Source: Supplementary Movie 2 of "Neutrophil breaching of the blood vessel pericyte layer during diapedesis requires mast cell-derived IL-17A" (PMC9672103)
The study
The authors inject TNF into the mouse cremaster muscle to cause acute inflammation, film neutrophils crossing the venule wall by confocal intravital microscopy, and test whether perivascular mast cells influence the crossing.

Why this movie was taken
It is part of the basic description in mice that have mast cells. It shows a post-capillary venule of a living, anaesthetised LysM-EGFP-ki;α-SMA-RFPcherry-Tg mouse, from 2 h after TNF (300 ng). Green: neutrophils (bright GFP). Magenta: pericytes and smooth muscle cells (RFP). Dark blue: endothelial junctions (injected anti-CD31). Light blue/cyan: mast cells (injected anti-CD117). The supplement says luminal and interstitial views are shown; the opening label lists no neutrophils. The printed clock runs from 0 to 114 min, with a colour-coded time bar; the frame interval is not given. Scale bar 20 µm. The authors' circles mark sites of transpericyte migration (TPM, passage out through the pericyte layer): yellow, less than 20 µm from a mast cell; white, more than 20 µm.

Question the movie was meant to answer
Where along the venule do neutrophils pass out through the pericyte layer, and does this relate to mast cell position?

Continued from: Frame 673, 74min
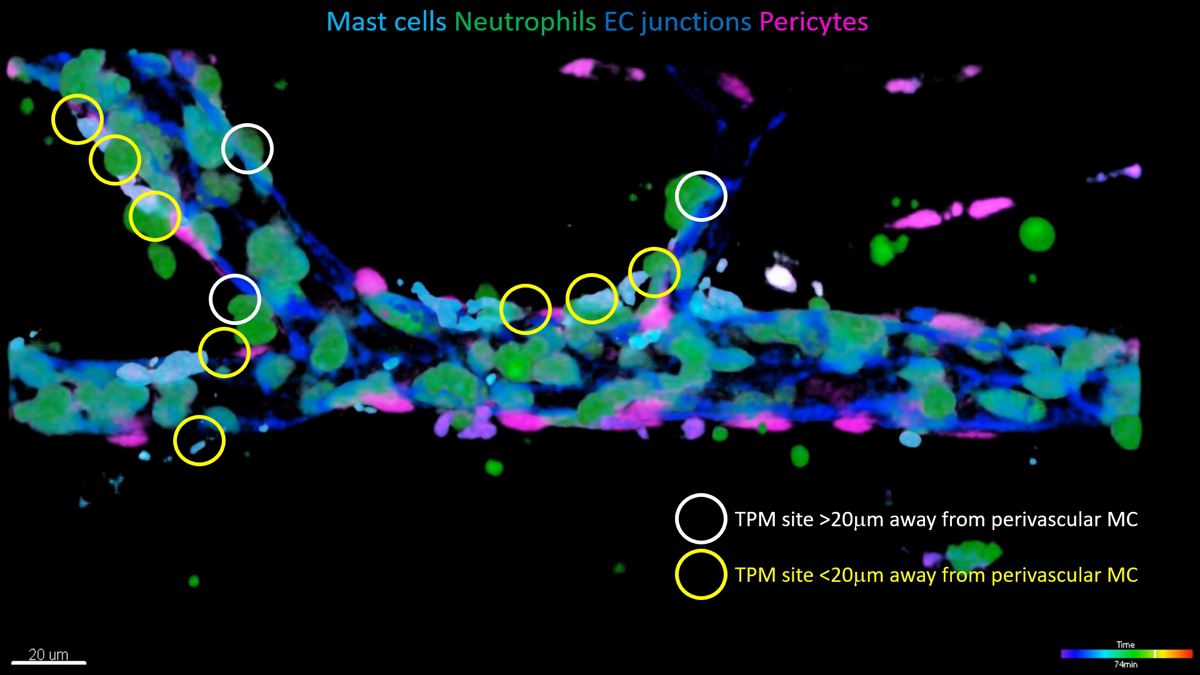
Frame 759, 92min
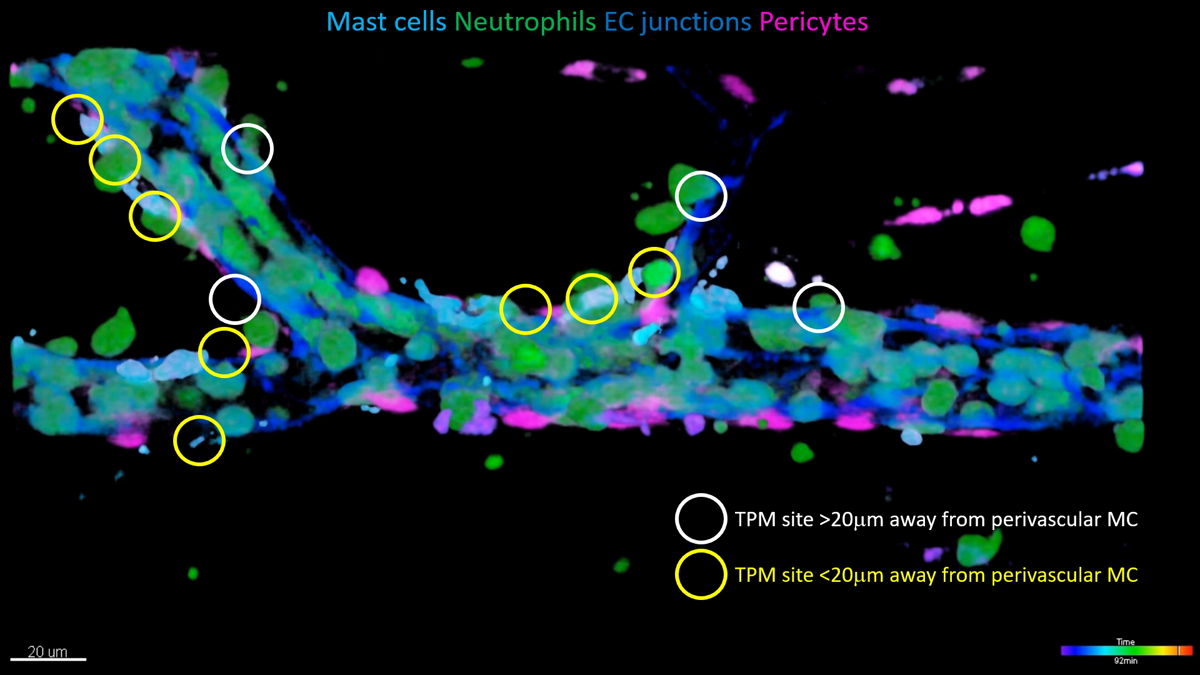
Neutrophil exit is not confined to mast cell-lined wall: the trunk past the narrow branch, previously without marked sites, gains its first at about 80–83 min, classed as mast cell-distant. The tally is now eight near and four distant. This crossing stalls: the protruding neutrophil sinks almost flush with the wall at about 90–91 min and swells out again by 92 min, as if probing a tight gap. In projection a small CD117- and RFP-bright body lies within 10 µm, so the class depends on depth or on that body not being a mast cell.

Near sites stay busy without new markings. At the lower end of the mast cell row, a neutrophil pulls free between about 80 and 83 min, then crawls some 30 µm across the fork toward the trunk, while another GFP-bright cell keeps occupying the site. At least two neutrophils have now left there, so circles probably undercount traffic. The one lying free at 74 min instead returns to the branch wall beside a pericyte by about 89 min. Beside the narrow branch, a second profile now stands off the wall, either a new cell or the lingering one finally leaving.

Intravascular neutrophils now cover nearly twice as much of the trunk as at 0 min, so arrival and retention outpace the exits seen here.

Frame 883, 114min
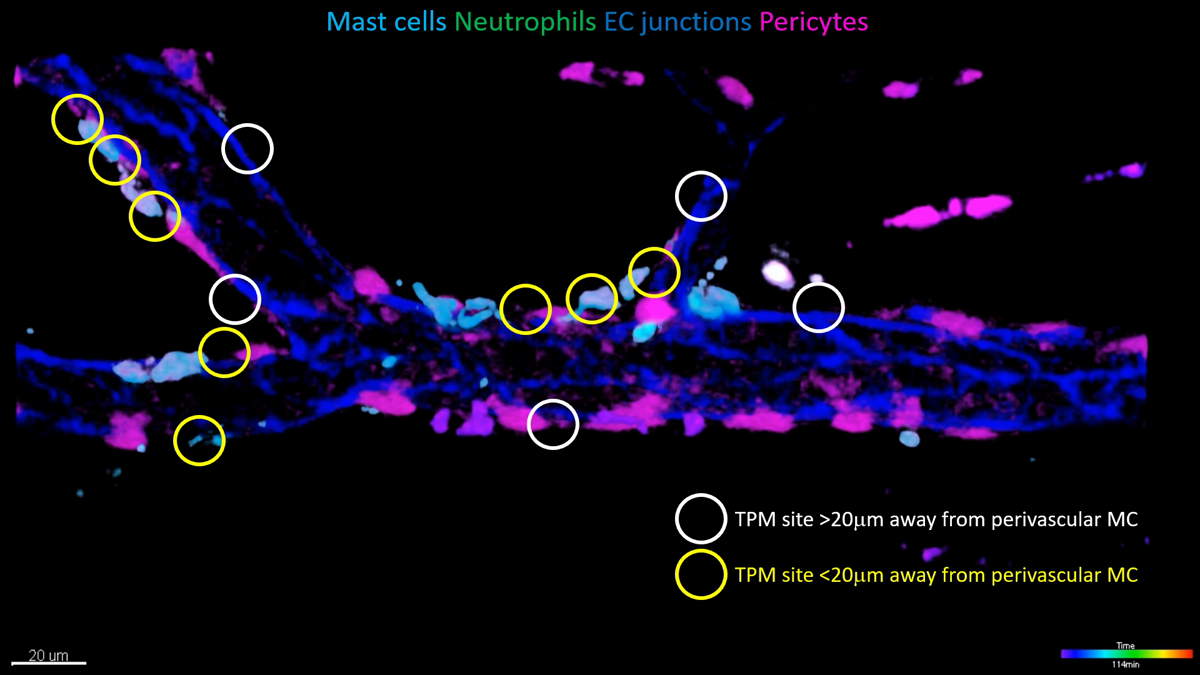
Neutrophils still leave in both settings. At about 95–96 min one lying against a pericyte on the trunk wall opposite the branches slides to the gap beside the next pericyte body, bulges through and remains there. This mast cell-distant site makes the final tally eight near and five distant. Midway along the wide branch's mast cell row, one neutrophil swells outward, stretches clear by about 101 min and ends free in the tissue, while another still spans the site, further evidence of a shared portal. On the trunk between the branches, another near-site neutrophil lifts off the wall at about 101–103 min.

Cell movement is shown only to about 104 min; the same image is then held while the clock runs to 114. The neutrophils are finally hidden, exposing a largely continuous CD31 tube, with no wall collapse despite repeated crossings. Mast cell bodies remain distinct but smaller, and the slender one is only fragments. Because CD117 signal fell on several cells, label loss or bleaching is at least as likely as degranulation.

Near exits lie in runs along mast cells, yet roughly half of the visible wall edge also lies within 20 µm of CD117 signal. Eight of thirteen therefore shows compatibility with mast cell guidance rather than a preference, and one venule cannot separate it from pericyte or matrix differences.

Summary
The inflamed venule lets neutrophils out through two cell layers: an endothelial tube, then pericytes. TNF is known to make endothelium adhesive, and at 0 min, two hours after TNF, neutrophils already crowded the trunk and branches, with some in the tissue. Mast cells lined only parts of the wall, mainly the wide branch's inner edge and the trunk between the branches, and mostly stayed put.

By 19 min neutrophils had crossed the pericyte layer at three marked sites around the fork; one first crept about 13 µm along the wall to a mast cell's tip. A fourth site followed by 37 min, and by 55 min there were nine, including both edges of the wide branch and the narrow branch. Two mast cell-near sites were added by 74 min, and distant ones at about 80–83 and 96 min. Some neutrophils emerged and crawled away within minutes, some came back to the outer wall, and others clung to it. Neutrophil cover of the trunk nearly doubled by 92 min, so arrival outpaced exit. New images end at about 104 min. With neutrophils then hidden, the CD31 tube remained largely continuous.

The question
Partly. Neutrophils left at discrete sites, eight within 20 µm of a mast cell and five farther away; the 114 min view shows all thirteen, and 19 and 55 min show them accumulating. Near sites form runs along mast cell-lined wall, whereas the crowded trunk past the narrow branch gained only one, at about 80–83 min. Proximity is not required, and preference is unproven: in projection roughly half the wall edge lies within 20 µm of CD117 signal, so eight of thirteen is not clearly above chance. At least the fork site looks closer than 20 µm in projection, and small CD117-bright bodies lie near some other distant sites, so classification depends on depth and on what counts as a mast cell. One venule with mast cells cannot show cause. In the study's companion movie of a mast cell-deficient mouse, neutrophils still fill the venule and cross pericytes at several marked sites, so mast cells are not essential for crossing.

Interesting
One neutrophil seemed to crawl within the wall toward the slender mast cell before exiting at its tip (0–14 min). This could be guidance or chance; I am confident of the path, not of attraction. Tracking many such cells relative to mast cells, with and without mast cells, would test it.

Neutrophils shared exit portals, notably at the lower end of the wide branch's mast cell row (49–92 min). Several neutrophils are known to pass through one exit site in the basement membrane and pericyte sheath (PMC6456621). Here one escaped cell also returned to the portal, so occupancy overstates reuse; I am fairly confident that at least two left there. Pericyte gaps, weakened matrix or a lasting cue could explain it. Tracking each crossing while labelling basement membrane would help.

The narrow-branch site was still occupied about 30 min after it was marked, while neutrophils left other sites within minutes. In other work the rear of an emerging neutrophil stays attached to the outer wall until CD31 signalling and integrin closure release it (PMC10431918). I am moderately confident of the delay, less that it is one cell. Higher-resolution tracking with integrin blockade could test this.

The slender mast cell's CD117 signal faded gradually: more than a third was gone by 37 min and nearly all by 74 min, with a distal part reappearing at 73 min when the imaged depth shifted. The broad mast cell lost about half of its signal too. Bleaching, loss of label and depth are therefore likelier than degranulation, in which my confidence is low. A granule-release probe alongside a stable mast cell reporter, with unstimulated controls, would help.

